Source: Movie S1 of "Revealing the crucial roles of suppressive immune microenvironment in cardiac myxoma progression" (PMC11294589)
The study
The authors profile the cells of human cardiac myxoma, a tumour of the heart, by single-cell RNA sequencing and tissue staining, and use cell culture to test how myxoma cells and macrophages affect each other.

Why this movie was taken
It is the myxoma-cells-only condition of a live proliferation assay; companion movies show macrophages alone and the two cell types together. Myxoma cells were isolated from patient tumours by enzymatic digestion and removal of CD45+ (immune) cells, grown in DMEM with 10% serum, and seeded at 4,000 cells per well of a 96-well plate. No inhibitor is described for this movie. The images are greyscale transmitted light from an Incucyte with a 10x objective, with no fluorescent marker. Single panel, one field of 1.75 x 1.29 mm; scale bar 400 µm. Images were taken every 4 h for 72 h; the clock at lower right reads days, hours and minutes.

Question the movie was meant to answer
How do isolated myxoma cells behave on their own over three days, and does their number, shape or position change?

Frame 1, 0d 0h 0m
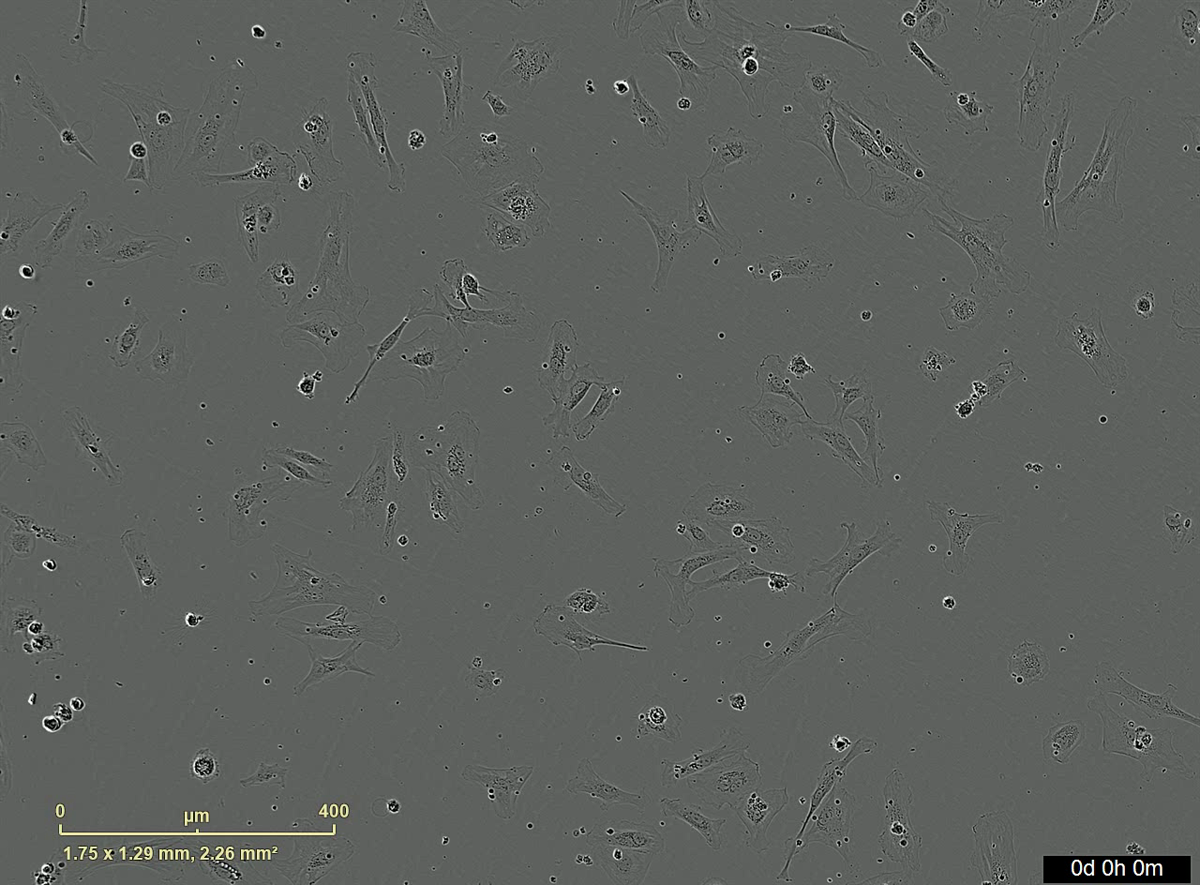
These are tumour cells from a human cardiac myxoma, taken out of the soft, proteoglycan-rich matrix they normally live in and grown on plastic. In the tumour they share that matrix with macrophages and other immune cells. CD45 depletion has removed most of that company, though stromal or endothelial cells could remain, and nothing here marks identity. Serum supplies mitogens and adhesion proteins, so the assay asks what the cells do without macrophage signals: divide, migrate, change shape or die.

At time zero the cells have already attached and spread, so adhesion and cytoskeletal assembly are well under way. They look mesenchymal and varied: some are narrow spindles, some stellate, others broad and thin with ruffled-looking margins. One cell has a wide front and a long, thin tail, the polarity of a migrating cell, although a single frame cannot show movement. Many hold dark granules and vacuoles around the nucleus, probably lysosomes, lipid or ingested debris, perhaps reflecting digestion stress. Scattered bright, rounded bodies may be dying, poorly attached or, less often, mitotic cells.

The culture is sparse, with most cells alone or in small groups touching at their edges, so space should not limit division or migration.

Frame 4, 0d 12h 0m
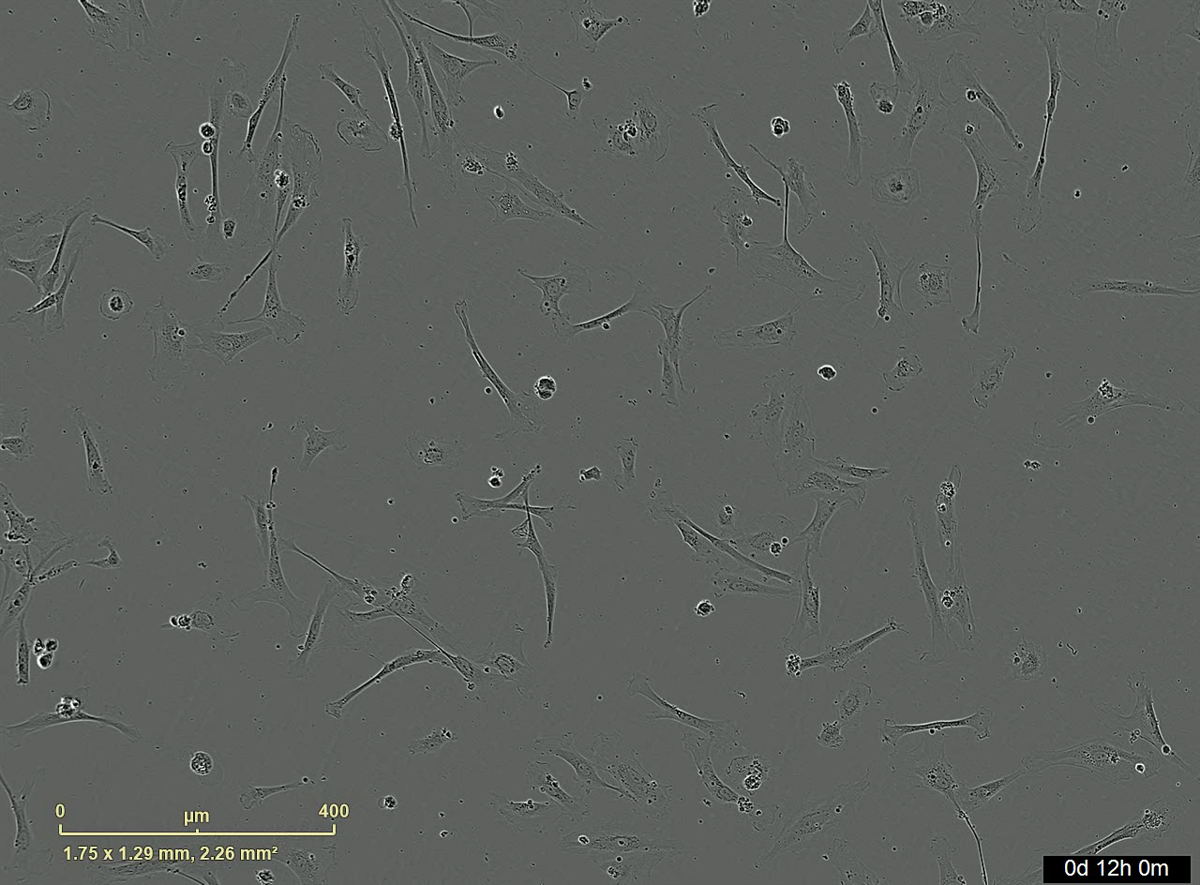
The myxoma cells have become actively migratory, and many have exchanged broad, flattened shapes for long spindles. The change is already plain by 4 h and persists. Attached debris stays in place while most neighbouring cells change position, so the rearrangement is real cell movement; the 4 h sampling leaves many individual paths uncertain. Several cells now have a fan-shaped front and a long, thin tail, supporting the migratory polarity suspected earlier. Actin-driven protrusion probably advances the front while myosin contraction and slow release of old adhesions leave the rear stretched behind.

Motility is uneven: a few rounded, granular cells barely move, perhaps because they are damaged or poorly adherent. Contacts form and dissolve, with cells crossing or touching at their tips but no cohesive sheet developing.

Cell number shows no clear rise, and no division can be followed. Some rounded bodies could be mitotic or dying cells, so proliferation remains unresolved. Without immune-cell partners added, these cells already move readily, although serum may be stimulating them.

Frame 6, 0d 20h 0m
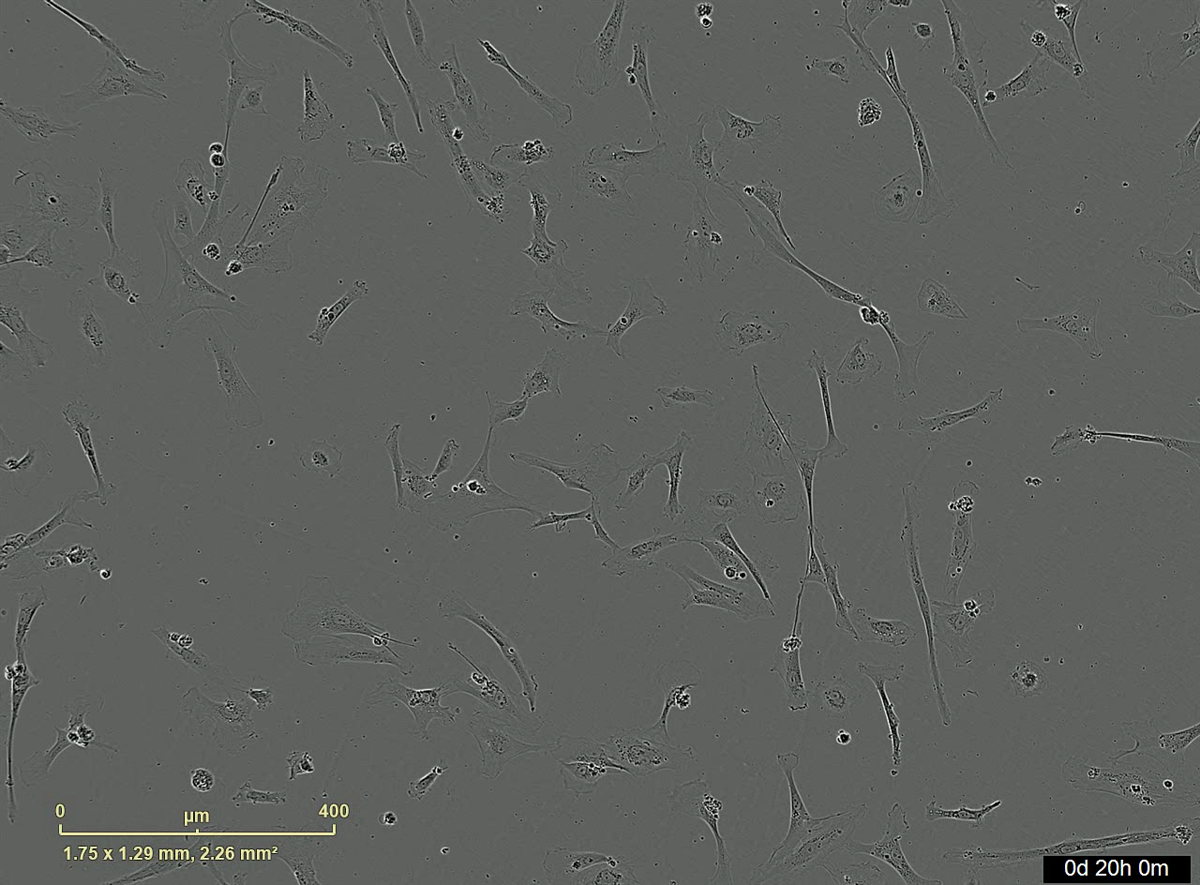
The myxoma cells keep migrating individually, remodelling both their shapes and their contacts. The crossed group near the middle at 12 h has opened out by 20 h, and a loose end-to-end chain now occupies nearby space, so these contacts look temporary rather than like the start of a cohesive sheet. Long spindles coexist with broad, fan-fronted cells, which suggests reversible cycles of protrusion, stretching and tail retraction rather than a one-way change to spindle form. One spindle toward the right, probably the same cell throughout, lengthens greatly while barely changing place, as if its ends pull apart faster than either releases.

Several bright rounded bodies disappear while others stay fixed. They may have detached, respread, divided or been taken up; 4 h sampling cannot tell. A spindle, then a broad cell, overlaps one refractile clump, which could mean adhesion or engulfment. Cell number shows no obvious rise, so movement still clearly outpaces any proliferation.

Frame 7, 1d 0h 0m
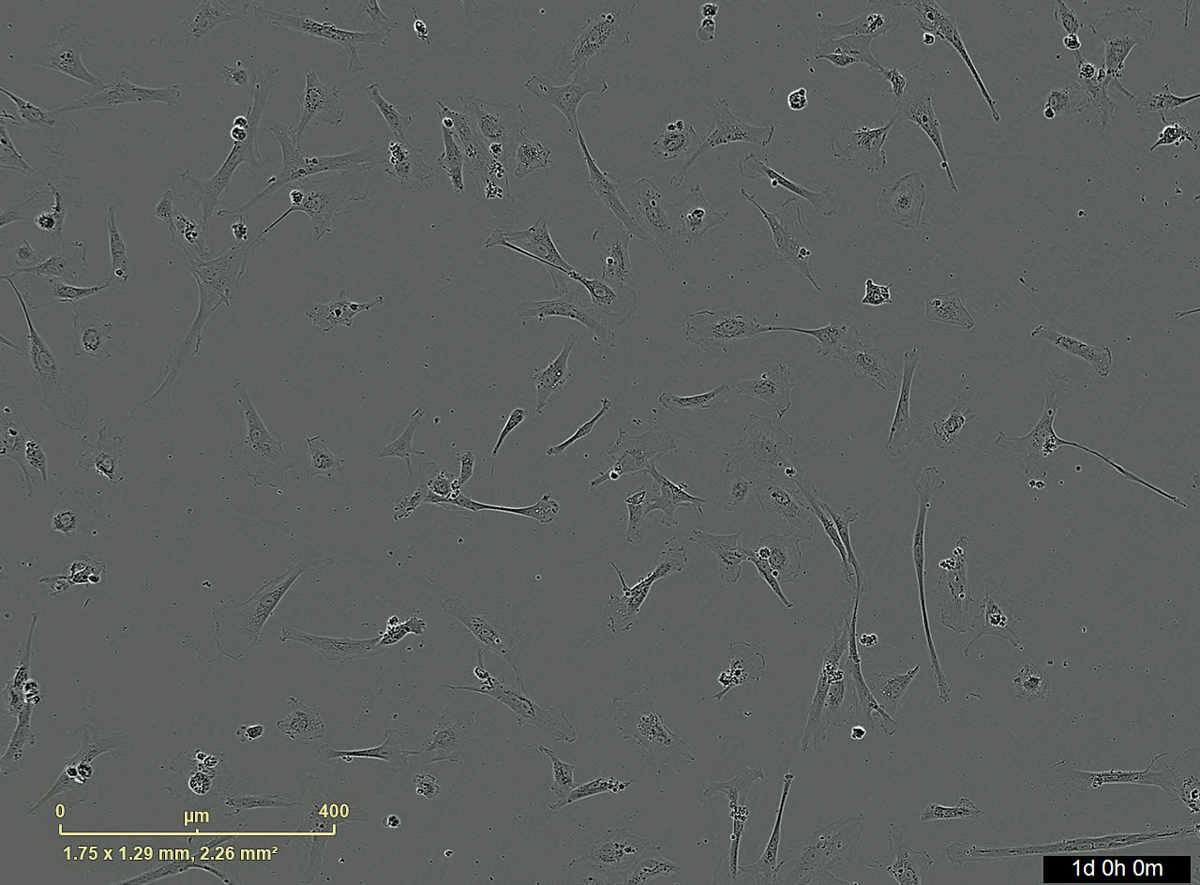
The myxoma cells keep migrating as individuals, and their contacts are still short-lived. The loose end-to-end chain right of centre has rearranged, with upper spindles now lying side by side and a thin link to the cells below. Another chain above it has separated, leaving a refractile clump near the old junction. Weak or rapidly remodelled cell–cell adhesion probably lets traction on the substrate pull such contacts apart.

The very long spindle on the right has stopped lengthening. It still spans about 350 µm and has shifted only slightly, while its upper end has broadened. Its two ends are probably pulling against each other in near balance, with one now forming a stronger protrusion.

Two clump-bearing cells nearby appear to have moved with their clumps, favouring firm attachment or uptake over chance overlap, although transmitted light cannot separate these two. No division can be followed and cell number is not clearly higher, so after one day the main change remains in shape and position.

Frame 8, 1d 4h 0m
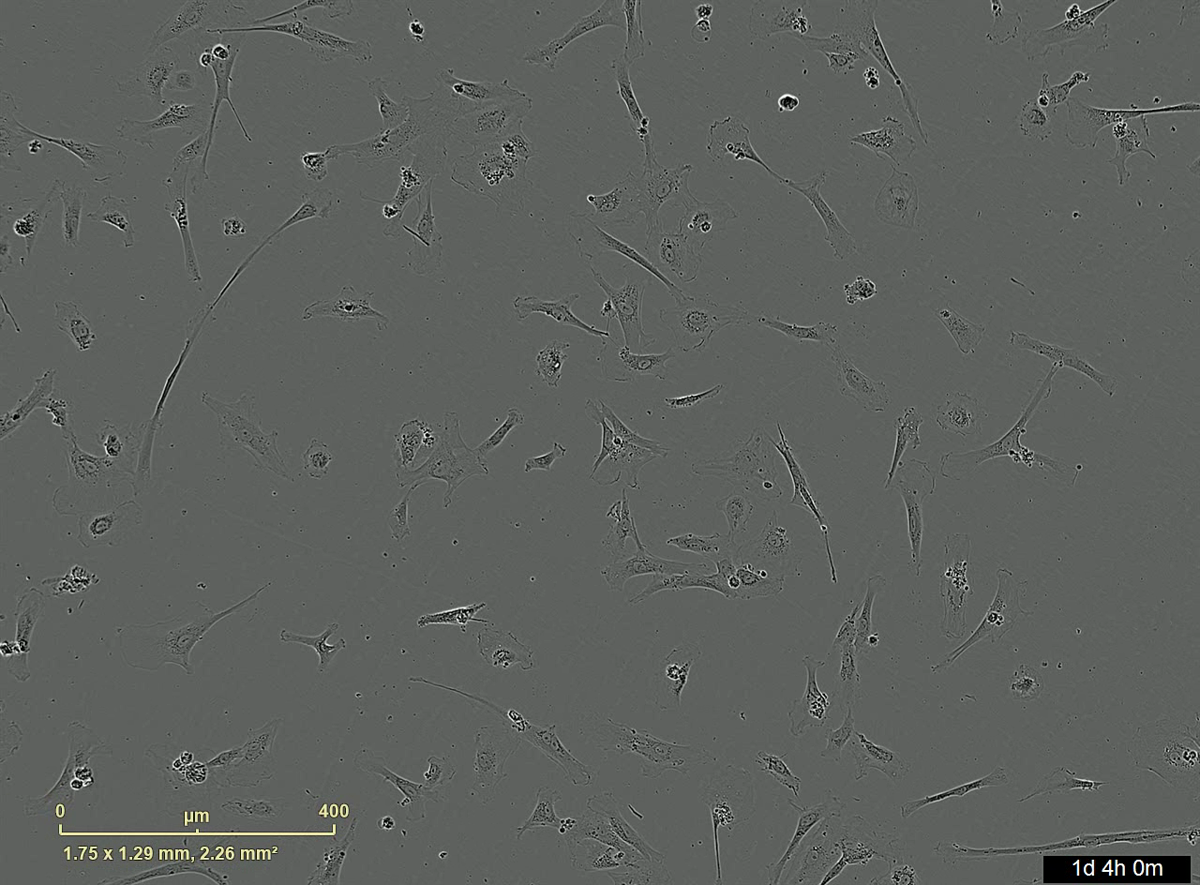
The myxoma cells are now resolving some of the tension built up during stretching, as long cells release one end and shorten. The very long spindle on the right is gone from its old span. A much shorter cell lies near its former upper end, so it probably let go below and retracted toward the end that had broadened, although 4 h sampling leaves its identity uncertain. The nearby stellate cell has likewise lost its roughly 200 µm tail. This supports traction between opposing ends, with rear adhesions yielding and myosin contraction then pulling the cell in.

Stretching continues elsewhere: a strand of nearly 500 µm now spans the upper left, either one cell or two end to end. The lower part of the right-of-centre chain has scattered, while other cells gather just to its left. Below centre, a cell with a lengthened tail has carried its refractile clump along, strengthening the case for attachment or uptake. No division is identifiable, and cell number shows no clear rise.

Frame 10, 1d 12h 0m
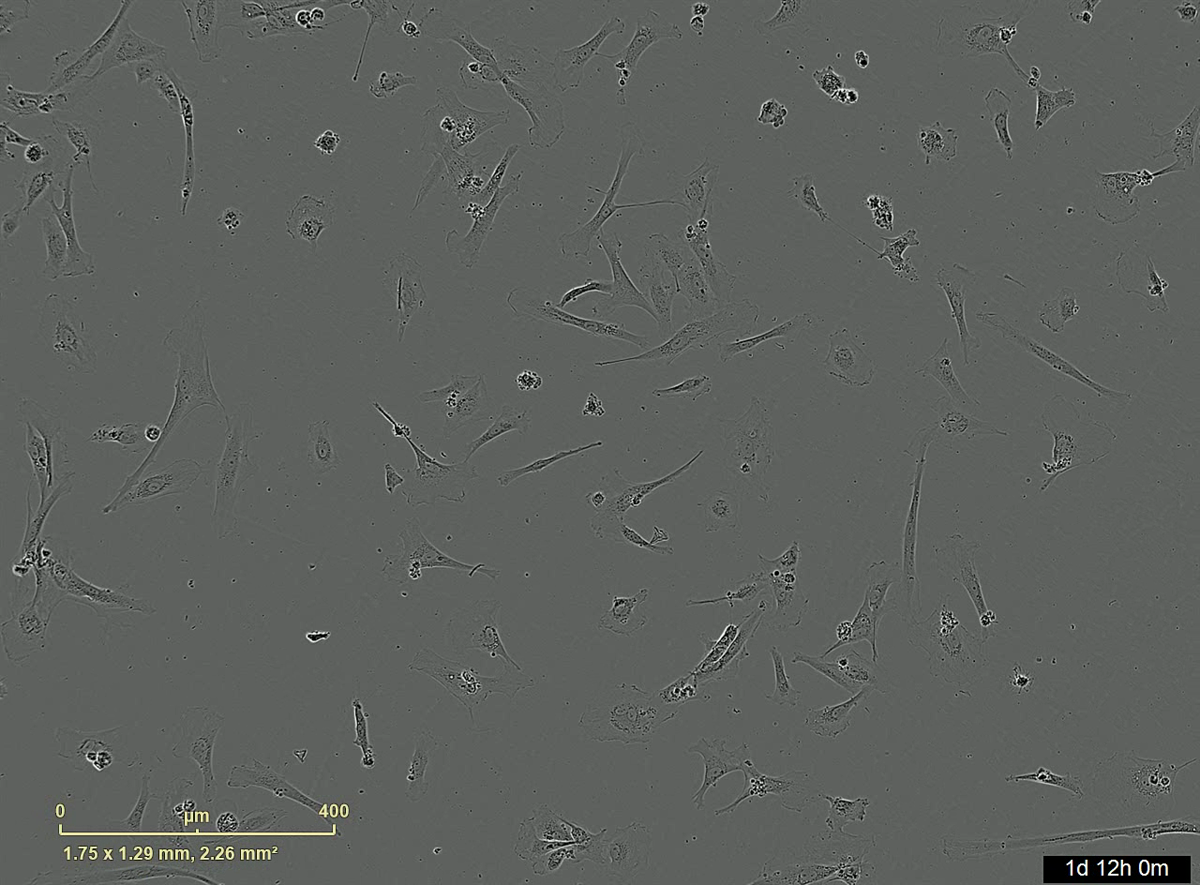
The myxoma cells keep cycling between stretching and recoil. The nearly 500 µm strand upper left has lost its old span by 1d 8h, and a cell of roughly 200 µm then lies along its lower half, so the upper end probably released and contracted toward the lower. By 1d 12h a cell there, probably the same one, has a broad upward front and a long tail, suggesting that recoil is followed by renewed protrusion.

Timing differs between cells. Right of centre, a spindle lengthens steadily from about 170 to 270 µm. The very long cell at the lower right edge withdraws its inner tip by roughly 80 µm at 1d 8h and re-extends most of that by 1d 12h, so that end slipped and regrew.

Two cells collapse. At lower left a stellate cell shrinks by 1d 8h to a compact refractile body by 1d 12h, probably dying. At right a granular disc-shaped cell that has not moved since 0 h finishes contracting into a spiny refractile body, perhaps also dying.

Of two clump-bearing cells nearby, one shifts with its clump; the other's clump stays nearly fixed and ends at the cell's lower tip, which favours surface attachment there. No division is identifiable, and number shows no clear rise.

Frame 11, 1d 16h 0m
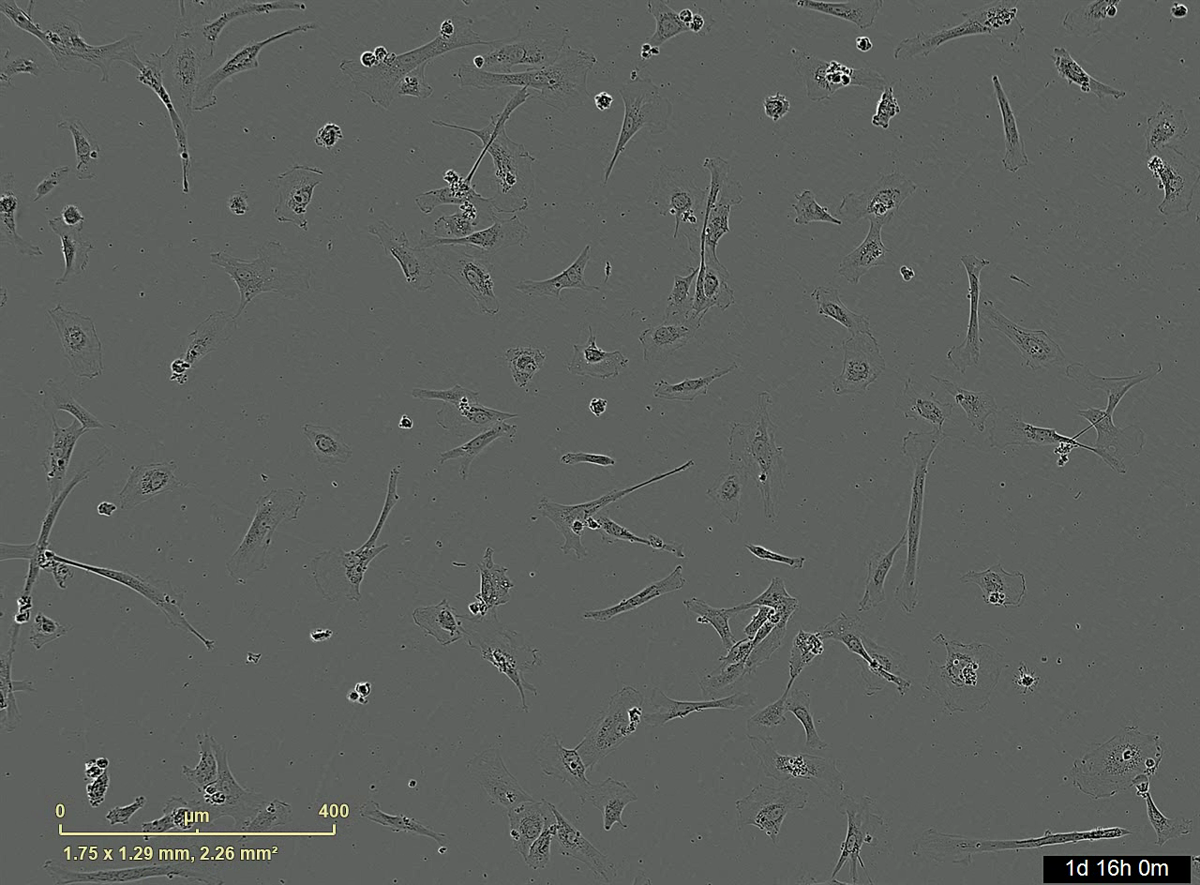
The myxoma cells keep trading stretch for release, now on opposite schedules. The very long cell at the lower right edge has drawn its outer end well into view while its inner end has broadened and advanced about 45 µm, so its outer grip probably yielded. The right-of-centre spindle has not lengthened further and stays near 265 µm. The upward-fronted cell on the left has left its long tail track; a broad cell roughly 150 µm farther up, probably the same one, suggests tail release during forward migration.

Near the centre, a fan-fronted cell advances while its tail tip hardly moves, stretching from about 185 to 230 µm, as expected when protrusion outruns rear detachment. At the left edge, a spindle moves away from a refractile junction in the same manner: its leading tip advances roughly 90 µm while a thinning tail still reaches the junction.

The upper-central group has largely dispersed, leaving a tighter upright cluster, so contacts remain temporary. No division is identifiable, and number shows no clear rise.

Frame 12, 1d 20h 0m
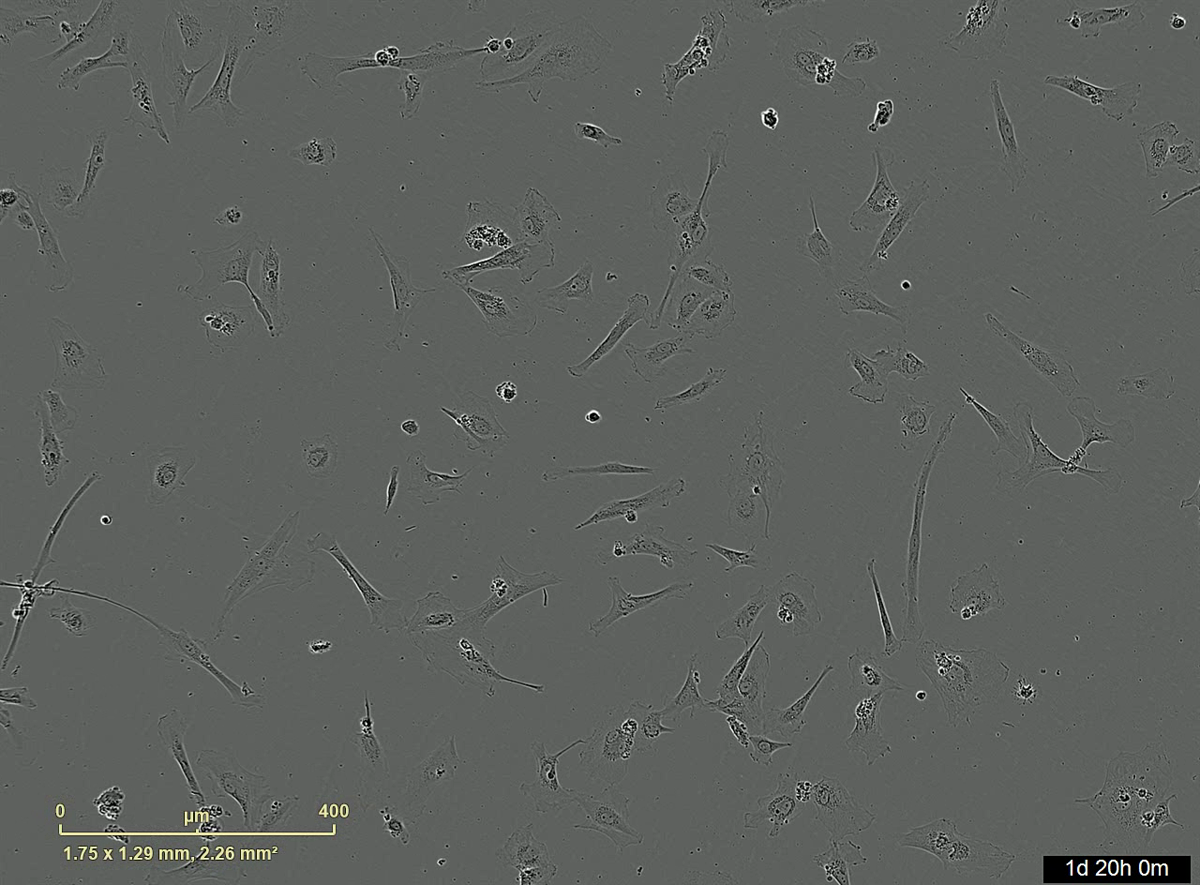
The myxoma cells continue to stretch and release, and the clearest case is migration against a tethered rear. The left-edge spindle has moved its body and leading tip another 90 µm or so outward, while its much thinner tail still reaches the refractile junction and seems to run past it. Protrusion at the front is probably outpacing rear detachment.

The very long cell at lower right has vanished from its span, and a broad cell about 160 µm long lies at its former inner end, supporting failure of the outer grip followed by contraction. Conversely, the right-of-centre spindle lengthens again, from about 265 to 345 µm, extending at both ends. Near the centre, the stretched fan-fronted cell has been replaced by a shorter one, possibly the same cell after recoil.

Upper left of centre, refractile clumps that lay on several neighbouring cells at 1d 16h have gathered into one mass about 60 µm across, probably brought together as their carriers met. The lower-central cluster has loosened. No division is identifiable, and number shows no clear rise.

